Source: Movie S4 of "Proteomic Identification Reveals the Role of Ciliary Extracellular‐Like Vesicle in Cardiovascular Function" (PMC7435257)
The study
The authors image single cultured cells from the side to see the primary cilium and the swelling on its membrane (the "ciliary bulb", which they call a ciliary extracellular-like vesicle, cELV). They examine its properties and its protein content, and test the proteins in cells, zebrafish and mice.

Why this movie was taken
To follow the swelling in live ciliated cells expressing CD63-GFP, a marker of extracellular vesicles. Grey is differential interference contrast (DIC); green is taken to be CD63-GFP. The text cites this movie for experiments without and with fluid flow; which clip has flow, its timing, direction and strength are not known here. The file joins three independent movies (A, B, C), so the view and cell change between clips. In the first frame a white arrow, probably marking the cELV, points to a small object above the cell surface. The printed clock reads 00:00 in the first frame and 10:15 in the last, probably min:s; it may restart with each clip. The cell line and scale are not stated in the text available.

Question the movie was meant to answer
How do the swelling and the CD63-GFP signal behave over time, without and with fluid flow?

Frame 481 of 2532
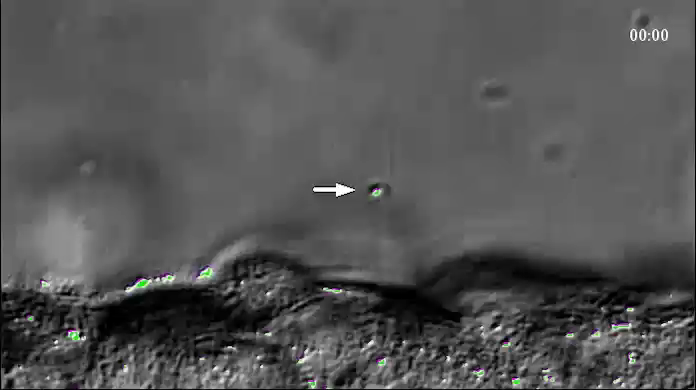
These cells sit in profile with their apical surfaces facing the medium, where a primary cilium can project. A cilium is a microtubule axoneme grown from a basal body and sheathed in membrane continuous with the cell's own, but with a gated protein content. In other epithelia it bends under flow and acts as a sensor, and cilia of several cell types can shed membrane as vesicles. CD63 is a tetraspanin, normally concentrated in late endosomes, lysosomes and exosomes, so CD63-GFP on a ciliary swelling would suggest that it shares membrane cargo with extracellular vesicles. The experiment asks whether the swelling keeps that cargo, moves or detaches, and whether flow changes this.

At the start of this merged view, the arrowed body, probably the cELV, stands clear of the cell surface and carries a compact CD63-GFP spot. The fluorescence-only version of the clip, shown just before, has the same spot, the apical patches and the deeper puncta, so these are genuine signal and not DIC glare; the puncta fit endolysosomal stores. That version also shows one separate CD63-GFP body drifting slowly through the medium at about 05:05 to 05:15 while the swelling still holds its spot, so labelled free bodies exist here, of unknown origin. Its last 20 s or so show a different view that cannot be followed from the earlier one.

No shaft can be traced from the arrowed body to a cell, so its attachment is inferred, and a free vesicle remains possible. Whether flow is on cannot be judged yet.

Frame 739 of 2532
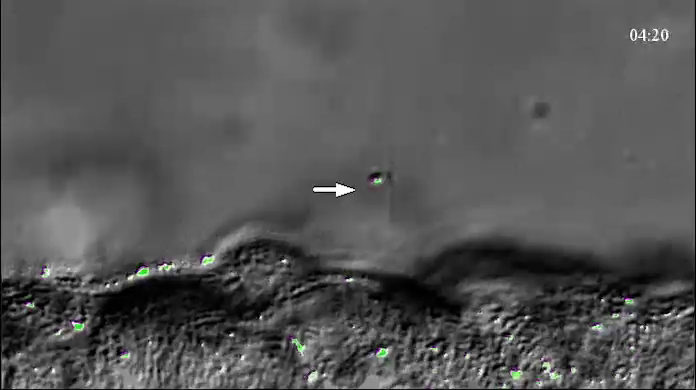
The cELV is probably tethered to a cell. Over 4 min 20 s it keeps its place above the same stretch of apical surface apart from small excursions, and its slow net rise is matched by the cells beneath, so that rise is drift of the whole field. Other small bodies in the medium change position or disappear between views, including two picked out by black arrows at 01:25, and none of these shows detectable CD63-GFP. This contrast makes a free vesicle less likely, although no ciliary shaft is visible to prove attachment.

The swelling also keeps its CD63-GFP cargo. In the merged view the spot drops out at times, notably around 00:30 to 00:45, 01:00 and 02:55 to 03:20, but it lies on a bright DIC highlight that can mask it, and the fluorescence-only version never loses it: its brightness rises and falls without a steady decline through the matching part of the clock. The apical CD63-GFP patches persist too, with no visible transfer toward the swelling; deeper puncta change shape or visibility slightly, perhaps as endolysosomes move through focus. The passing bodies could be drifting or carried by flow, and these views cannot separate the two.

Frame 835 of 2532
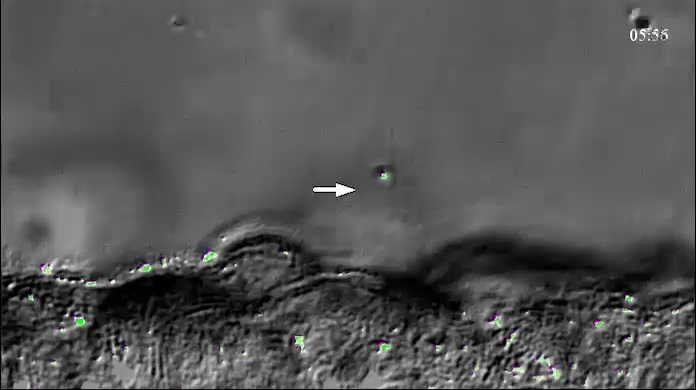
The cELV still appears to be held in place, and by 05:55 it keeps its single compact CD63-GFP spot, with no sign of detachment or cargo loss. It shifts slightly sideways relative to the cells, gradually over the interval, while its height above them barely changes. A small lean of a flexible cilium would explain this, but its DIC profile also becomes rounder and the cell outlines change, so focal drift could account for part of the shift.

Other bodies in the medium keep changing position, including one marked at 05:05. Some may be the same bodies moving slowly from view to view, and a blurred one lingers near the apical surface from 05:40 to 05:55. That would fit weak flow or diffusion better than fast flow, though their identities are uncertain.

A small additional CD63-GFP spot appears along the apical edge late in the interval. It lies on a row of bright DIC granules, so a change in focus is as likely as endolysosomes arriving there.

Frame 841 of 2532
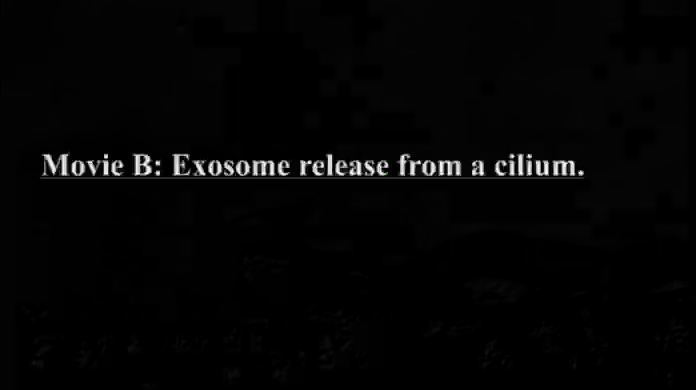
No cells are in view here: the first clip has ended and a title card announces Movie B, "Exosome release from a cilium". In the last view of clip A, at 05:56, the cELV was still above the same cells with its CD63-GFP spot, so no release was seen there.

The title is the authors' interpretation, still to be tested. Convincing release would show a CD63-GFP-bearing swelling first held by a cilium, then separating and moving independently of the cell, while the cilium stays in focus. Otherwise, focal drift or a passing vesicle could look similar. The word "exosome" also matters: exosomes are classically released when multivesicular endosomes fuse with the plasma membrane, whereas vesicles pinched directly from ciliary membrane are usually called ectosomes. CD63 alone cannot separate these routes, since it can also reach the surface membrane. The next clip shows a different view, so its cell cannot be treated as a continuation of this one.

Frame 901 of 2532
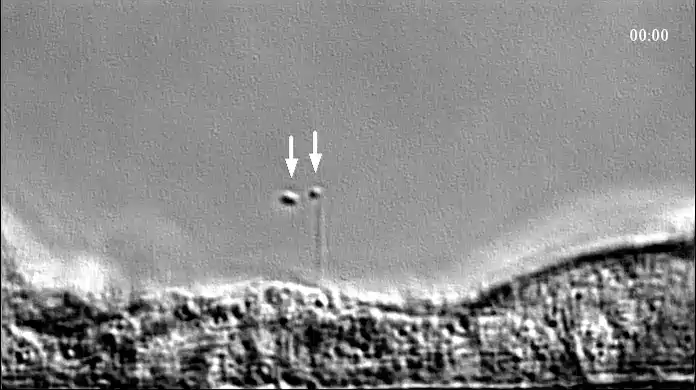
This cell holds a primary cilium upright in the medium: a thin, straight shaft rises from the apical surface and ends at or just beside a small arrowed body, probably a cELV at its tip. This is the first clip in which an axoneme-like support can be followed down to a cell, so attachment rests on better evidence here. In other cells, the ciliary tip is where intraflagellar transport trains turn around and where ectosomes can bud, making it a plausible place for membrane to swell.

A second, larger and more elongated arrowed body lies beside the tip at a similar height. It has no clear shaft, so it could be a swelling tethered out of focus, a vesicle already released, or one passing by. Release itself has not been seen.

The shaft shows no obvious bend, which argues against strong flow but does not exclude weak flow. No fluorescence appears anywhere, not even the cell's own endolysosomal puncta, so this clip appears to show DIC alone. It cannot report whether the swelling carries or loses CD63-GFP. The clock has restarted at 00:00.

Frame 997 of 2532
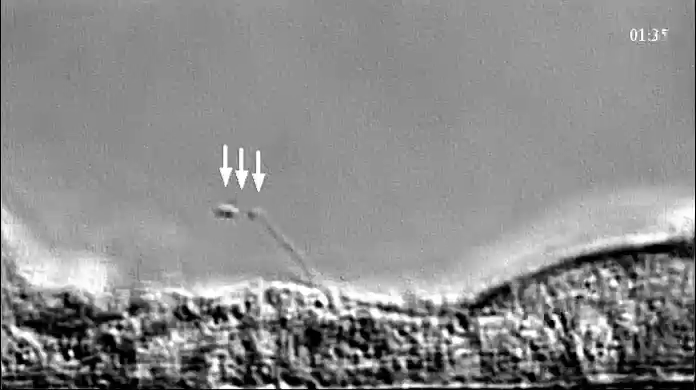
The cilium swings over as a flexible rod anchored at its base, and it carries both arrowed bodies with it. The shaft stays near upright, with only a slight sway, until about 00:50. It is already leaning by 00:55, stands about 50° above the apical surface by 01:05, and leans a little further, to about 45°, by 01:35, while its base stays at nearly the same apical site. Most of the shaft remains fairly straight, so bending is probably concentrated near the base or the whole cilium pivots there.

The larger body keeps almost the same gap from the tip throughout, which corrects my earlier openness to a released or passing vesicle: it is probably tethered to the tip, perhaps by a thin membrane bridge. At about 01:10 it resolves into two lobes, so the tip carries three small bodies in a row, as the three arrows now indicate. It looked elongated from the start, so turning of a two-lobed body explains this better than a new vesicle budding. No release has occurred.

A sustained one-way tilt within seconds fits flow starting: in the paper's Movie 2, a cilium with a tip swelling bends over within about 2 s of its labelled flow. Flow is not labelled here, so basal-body rotation or another cell-driven movement remains possible.

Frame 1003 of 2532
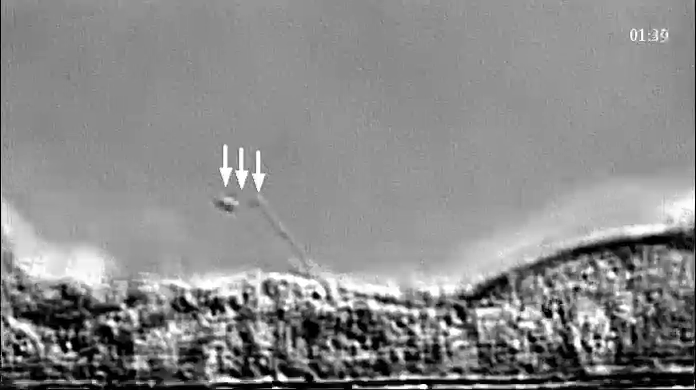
The cilium holds its tilted posture, with no sign of release. Between 01:35 and about 01:39 the cell surface, ciliary base, shaft and both arrowed bodies all rise by a similar small amount, so this is a shift of the whole field and the cilium has not straightened. Its angle to the apical surface is essentially unchanged.

Staying over, with no visible swing back, suggests a steady load such as continuing flow, or a new resting angle set at the base; a brief push would probably have let an elastic axoneme recover by now.

The larger body keeps nearly the same gap from the tip, which still favours a tether, although no membrane bridge can be resolved. It looks a little more compact and tilted, while the small body at the tip is fainter. Slight rotation or a focus change during the shift could explain both, so neither is evidence of pinching off. CD63-GFP remains undetectable.

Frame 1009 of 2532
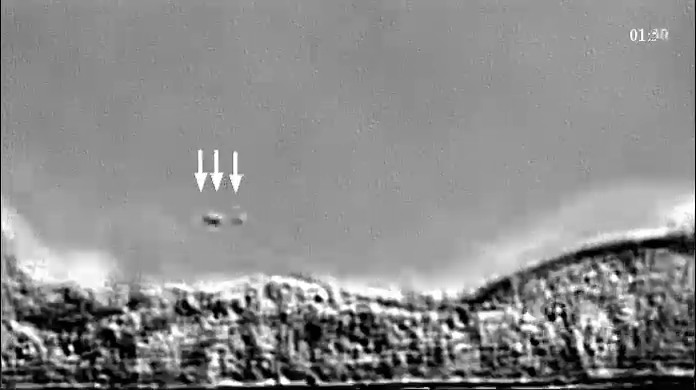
The cilium probably leans further over, taking both bodies closer to the apical surface, but its support can no longer be seen. Between about 01:39 and 01:45 the pair drops and shifts in the direction of the earlier tilt while the cells barely move. Its new position lies at about one cilium length from the old base, as expected for a rod pivoting there, and a faint distal piece of shaft still trails from the smaller body toward the cell.

By about 01:50 no shaft is visible. The bodies keep similar spacing and come back slightly, which fits an elastic tether better than being carried away. However, detachment of both together, followed by slow drift, cannot now be excluded; the shaft may simply have left focus or been lost to compression.

This further lean weakens my earlier idea of a new fixed resting angle; a growing or fluctuating load, such as flow, or movement at the base fits better. CD63-GFP remains undetectable.

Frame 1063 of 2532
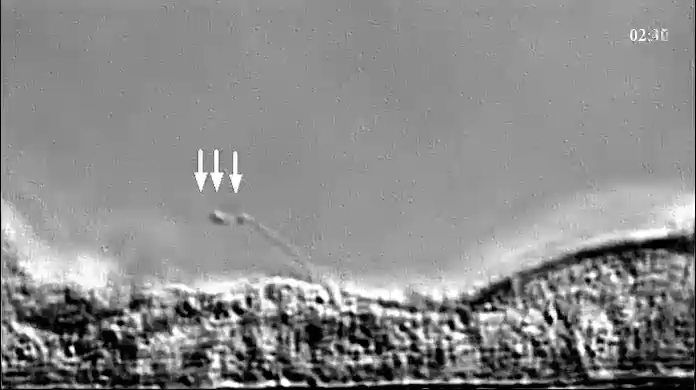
The cilium still holds both bodies: by about 02:00 to 02:05 its shaft is visible again, running obliquely from the apical surface to the smaller body at its tip. This corrects my concern that the pair had detached and drifted. The shaft had probably left focus or been lost to compression.

From then until 02:40 the cilium keeps a nearly constant, strong lean of roughly 40° above the apical surface, with little bend along its length. The fluctuating load I suggested is now less likely; a steady flow or a stable new angle at the base fits better, and this view cannot separate them.

The larger body turns slightly on its tether. Around 02:25 it again resolves into two lobes, so three small bodies hang in line with the inner lobe close to the tip, and by 02:35 it looks like one elongated body with a gap once more. The same three-part view appeared at about 01:10, so this is probably a two-lobed swelling rotating, or beads on a membrane thread, and not a new vesicle budding. No release has occurred.

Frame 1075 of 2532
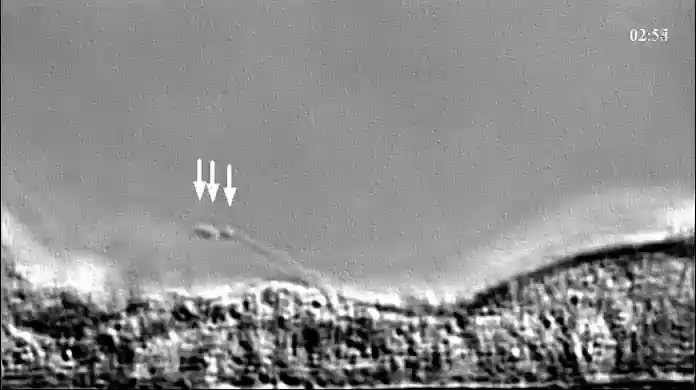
The cilium leans over again, carrying both bodies closer to the apical surface. It holds its angle until about 02:45, then drops by roughly a tenth of a right angle by 02:50. The cells move slightly the opposite way during that step, so drift of the field cannot explain it. Between 02:50 and 02:55 the cells and bodies mostly drop together, which is drift. The shaft remains fairly straight and rooted near the same apical site, as expected if most bending occurs at or near the base.

This renewed step weakens my reading of a steady load or stable new base angle: stepwise increases in flow, or slow yielding at the basal anchorage, would fit better, but flow timing is unknown.

The larger body keeps almost the same distance from the tip, supporting a tether. It again looks two-lobed, perhaps two joined swellings or one body rotating through focus. No release has occurred, and CD63-GFP remains undetectable.

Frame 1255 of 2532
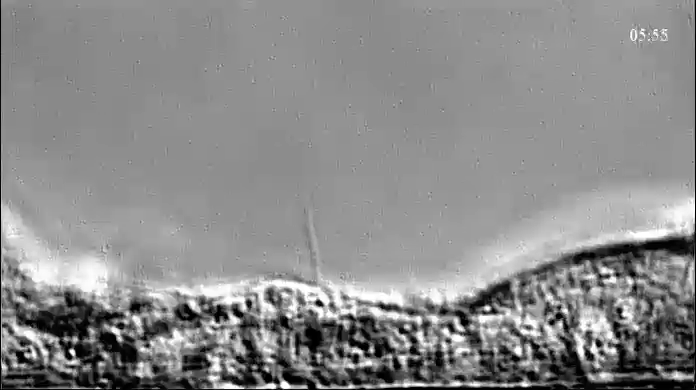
The cilium loses its swellings and springs back toward upright between about 05:10 and 05:15. Before that, it stays low, mostly around 30° above the apical surface, until about 04:00, rises to nearly 50° by about 04:20, and then holds there while still carrying the bodies. At about 04:00 they again resolve as three in a row. At 05:10 the group is intact, on a shaft at about 50° to 55°. By 05:15 the whole group is gone and the shaft stands at about 70°, nearing 80° by 05:55, rooted near the same apical site. This recovery counts against slow basal yielding or a lasting new base angle and favours an elastic cilium relieved of a load.

Losing the swellings would reduce drag on the tip. However, in the paper's Movie 2 a cilium springs upright about 1 s after labelled flow ends and keeps its swelling, so a drop in flow alone could cause the rebound. The earlier rise suggests that the load was already weakening, or the base was repositioning. Separation falls inside a single 5 s gap, so whether release or rebound came first is unknown.

The tip group, including the small body, disappears while the shaft stays visible and does not return, making detachment more likely than defocus. The shaft looks shorter than when it leaned, but it also looked shorter when upright at the start, so tilt in depth may explain much of this. No fluorescence is shown here, so the exosome label is unproven.

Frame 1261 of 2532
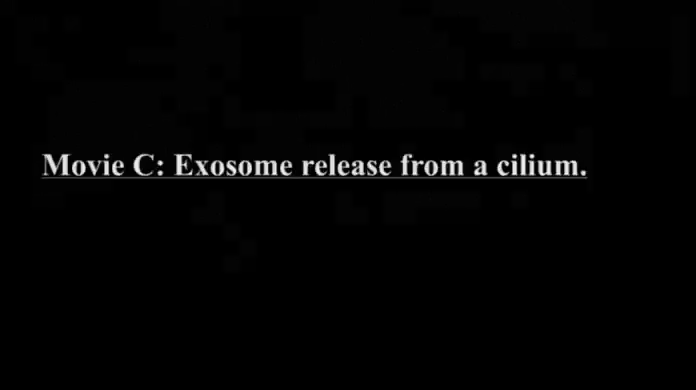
No cells are in view: the second clip has ended and a title card announces Movie C, again "Exosome release from a cilium". In the last view of clip B, at 05:55, the cilium still stood near upright on the same apical site without its tip bodies. The swellings did not come back into view before the clip ended, which fits loss better than a brief focus lapse, but the moment of separation was never seen.

The repeated title suggests that the authors regard clip C as a second example of release, which would help show that shedding is not peculiar to one cell. Its value will depend on what clip B lacked: a visible separation with the shaft in focus, a CD63-GFP signal on the departing body, and a clue to whether lean or flow precedes it. The next cell should be judged afresh, since its cilium and flow conditions may differ.

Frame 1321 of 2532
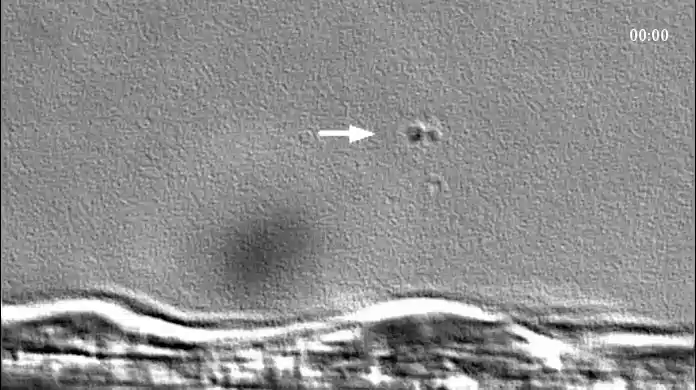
A new cell opens this clip, and its arrowed body, probably a cELV, sits far above the rounded crest of the apical surface, which probably bulges over the nucleus. The body looks two-lobed, like the larger one in clip B; it could be two joined swellings, a swelling beside the ciliary tip, or a vesicle already pinching in two, and one view cannot decide.

No shaft can be followed down to the cell, so attachment is less secure than at the start of clip B. A fainter small body lies between the pair and the apical surface, roughly in line with the crest. It may be a short in-focus piece of cilium or a second swelling along it, but a free vesicle would look similar.

The clock has restarted at 00:00, so this is the baseline and nothing has been released yet. CD63-GFP is not visible, leaving cargo untested. Bodies that keep station above this cell would point to a tether; independent movement would point to release.

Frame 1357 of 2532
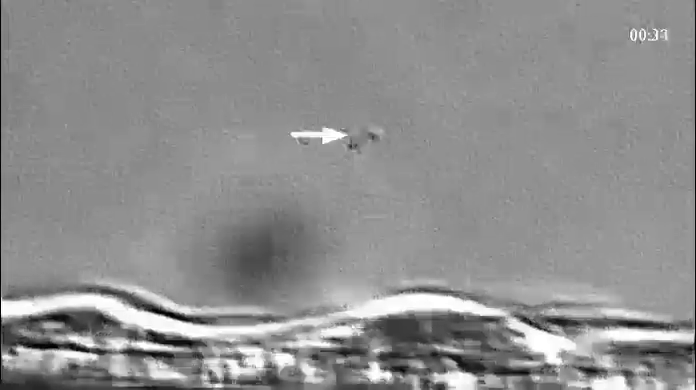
The two-lobed cELV is probably held by a flexible tether, most likely an unseen cilium, that is swaying under load. By 00:05 the pair swings sideways and slightly lower, it comes most of the way back by 00:10, then it moves more slowly in the same direction until just after 00:30. The cells barely move sideways, so this is not field drift. The pair also ends slightly closer to the apical surface, roughly as expected for a rod pivoting near the crest. The return suggests elastic recoil, although back-and-forth fluid movement could do the same to a free vesicle.

A brief push followed by weak, sustained flow would fit, but cell-driven movement at the base could too. The lobes change angle and spacing without lasting separation, probably by rotating, so no release is shown. The fainter lower body is no longer visible, but compression could hide it as well as any shaft. CD63-GFP remains undetectable.

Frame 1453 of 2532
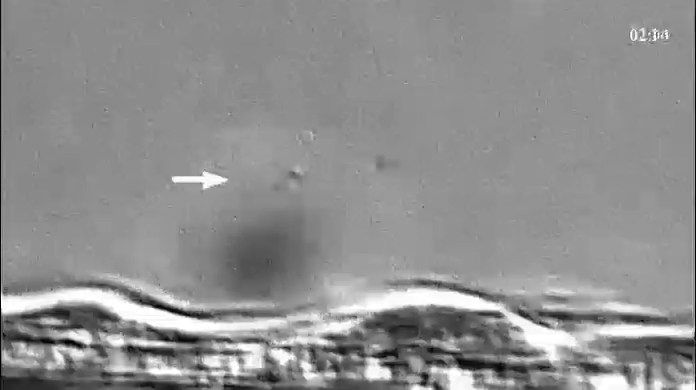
The cELV is almost certainly still tethered, on a cilium that leans much further over and then sways around the new position. By about 00:50 the two-lobed body has moved well to the side and closer to the apical surface, while the cells stay put. From the start of the clip, its positions fall on one circular arc that spans about 50° and is centred near the crest, with the radius constant to about 2%. A rod of fixed length pivoting at its base would give this path, and a free vesicle would hardly do so, even though no shaft is visible. From 00:50 it lifts slightly by about 01:20, leans further by about 01:30 to 01:55, then partly recovers by about 02:10. Recoiling along the same arc favours an elastic axoneme under fluctuating load.

Flow is a plausible load: other bodies appear in the medium around 01:35 and 02:10, on the side the cilium leans away from, but each is seen in too few views to trace its path. The last one is therefore more likely passing than shed. A small ring stays fixed while the cELV swings, so it is probably an optical speck and no released vesicle. One lobe fades by about 02:10, perhaps by rotating or defocusing. No fluorescence is shown in this clip.

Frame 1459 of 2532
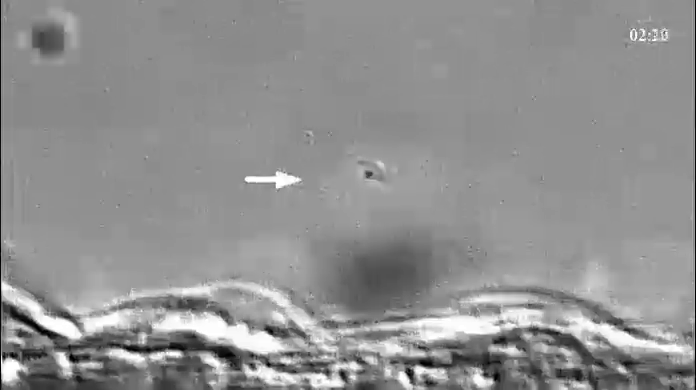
The cELV can no longer be confidently tied to its cilium. Between about 02:10 and 02:14 the cell outlines change in one step, too fast for cells to crawl or reshape, so the stage, the focus or both probably moved, perhaps to follow the body. The same cells may be present, since a hazy shadow still lies over a dip between two apical crests, but this is uncertain. The body's displacement therefore cannot be read as a swing, recoil or release.

The arrowed body may also be the one that was passing nearby, though the arrow suggests the authors treat it as the cELV. From 02:14 to 02:20 it stays nearly still relative to the cells, as expected for a tether or a vesicle in quiet medium. Its compact dark core and bright crescent probably reflect focus or orientation. Separation during the jump cannot be excluded, but none is seen.

The small ring keeps its image position through the jump, supporting an optical speck. No shaft or CD63-GFP signal is visible.

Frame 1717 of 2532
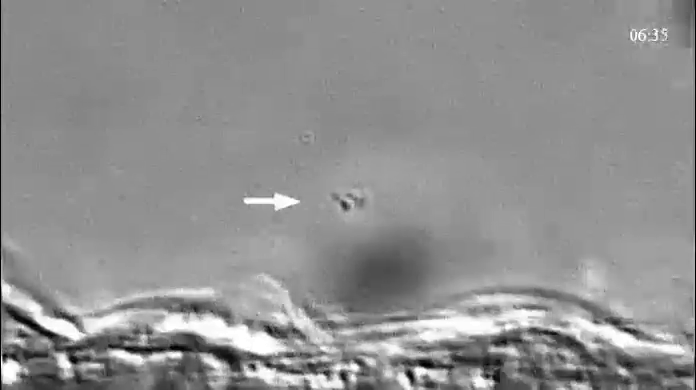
The arrowed cELV is probably still held near these cells, because it stays within a small region of medium for over four minutes. It sinks toward the dip between the two apical crests and shifts slightly sideways, with most of the descent before about 03:45. It lifts a little by 04:24, drops again by 05:10, then keeps nearly the same place to 06:35. The cells barely shift, so field drift does not explain this. Slow settling that stops well short of the cells fits an unseen cilium finding a new angle better than a sinking vesicle, and strong steady flow would have swept a free body away. This makes attachment somewhat likelier than in my last note, although a free vesicle in quiet medium remains possible.

The body changes from a dark core to two lobes, then a cluster of small dark points. Rotation, focus or partial fragmentation could explain this, but no piece visibly leaves. One crest changes outline reversibly, then again at 06:35, so blebbing cannot be distinguished from a focus change. CD63-GFP remains undetectable.

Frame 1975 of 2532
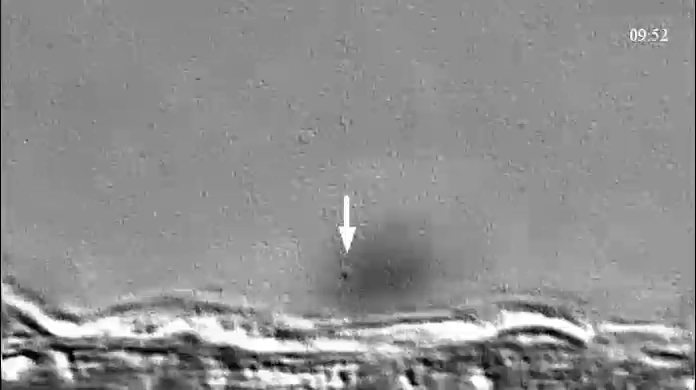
The cELV drops toward the dip between the apical crests, so it is now as likely to be a released, settling vesicle as one held by a cilium. Most of the descent comes between 06:35 and 07:20, followed by a slow creep that leaves it at roughly a third of its starting height by 09:52. My earlier argument that it had stopped well short of the cells no longer holds. It falls almost straight down, whereas a cilium rooted below should carry its tip sideways, unless it leans toward or away from the viewer. Such a lean would also defocus the body. The uneven speed does not fit simple settling in still medium, so a tether or weak fluid movement remains possible.

The cluster fades to a small dark core. Fragmentation could do this, but defocus and the surrounding shadow are as likely, and no piece visibly departs. The lobe on one crest is gone by 07:20 and the other crest flattens, so cell reshaping or focus change is occurring. The clock stays at 09:52 at the end, so small differences there carry no biology. CD63-GFP remains undetectable.

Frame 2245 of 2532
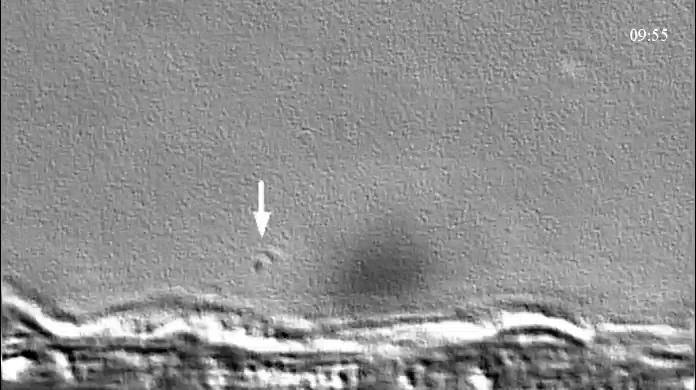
The cELV has probably come free and is being carried off by moving medium. It holds its place over the dip between the apical crests from 09:52 to 09:53, begins to edge away by about 09:54, and by 09:55 has travelled sideways farther than its own height above the cells. The apical outlines stay fixed, so this is no field drift. The abrupt start after minutes of slow creep suggests flow beginning or a tether giving way, and the similar steps in the last second fit transport better than a swing slowed by an elastic axoneme.

It also rises slightly, so it is not simply settling. A long, unseen cilium recoiling from a lean toward or away from the viewer could still look like this; continued travel without return would rule that out. The separation itself is not visible.

Clear of the hazy shadow, the body shows a dark core with a crescent beside it, which weakens my fragmentation reading. CD63-GFP remains undetectable.

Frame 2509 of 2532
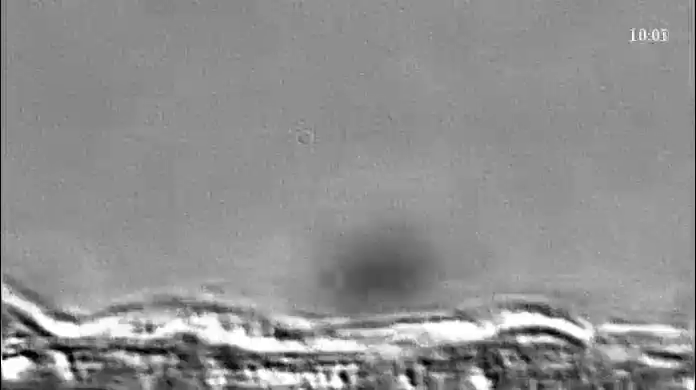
The cELV is now free and carried off by moving medium. From 09:55 to 09:56 it travels on in one direction across the neighbouring cell, without the progressive slowing expected of an elastic tether, and by 09:57 it has left the view. A cilium rooted near the dip would need to be implausibly long to reach so far, so the recoil I kept open is now very unlikely. The apical outlines stay fixed, ruling out field drift.

The medium itself reports flow. A blurred body much higher above the cells appears in three successive views at about 09:55 to 09:56, moving the same way. If it is one body, it covers about four times the cELV's distance in each step, at about four times the height. Fluid sheared over a fixed apical surface moves in this proportion, so the cELV is travelling as loose cargo would. Whether the flow was switched on or a disturbance passed is unknown. Core and crescent travel together, with no visible fragmentation.

Just after 10:00 a faint dark body with a paler edge shows beside the old site. It resembles the cELV, but the flow makes another passing body likelier than a return. The hazy shadow stays behind, so it is not part of the cELV. No cilium is revealed where the body had hovered, so the break from a cilium is still inferred, and with no fluorescence shown the exosome label remains unproven.

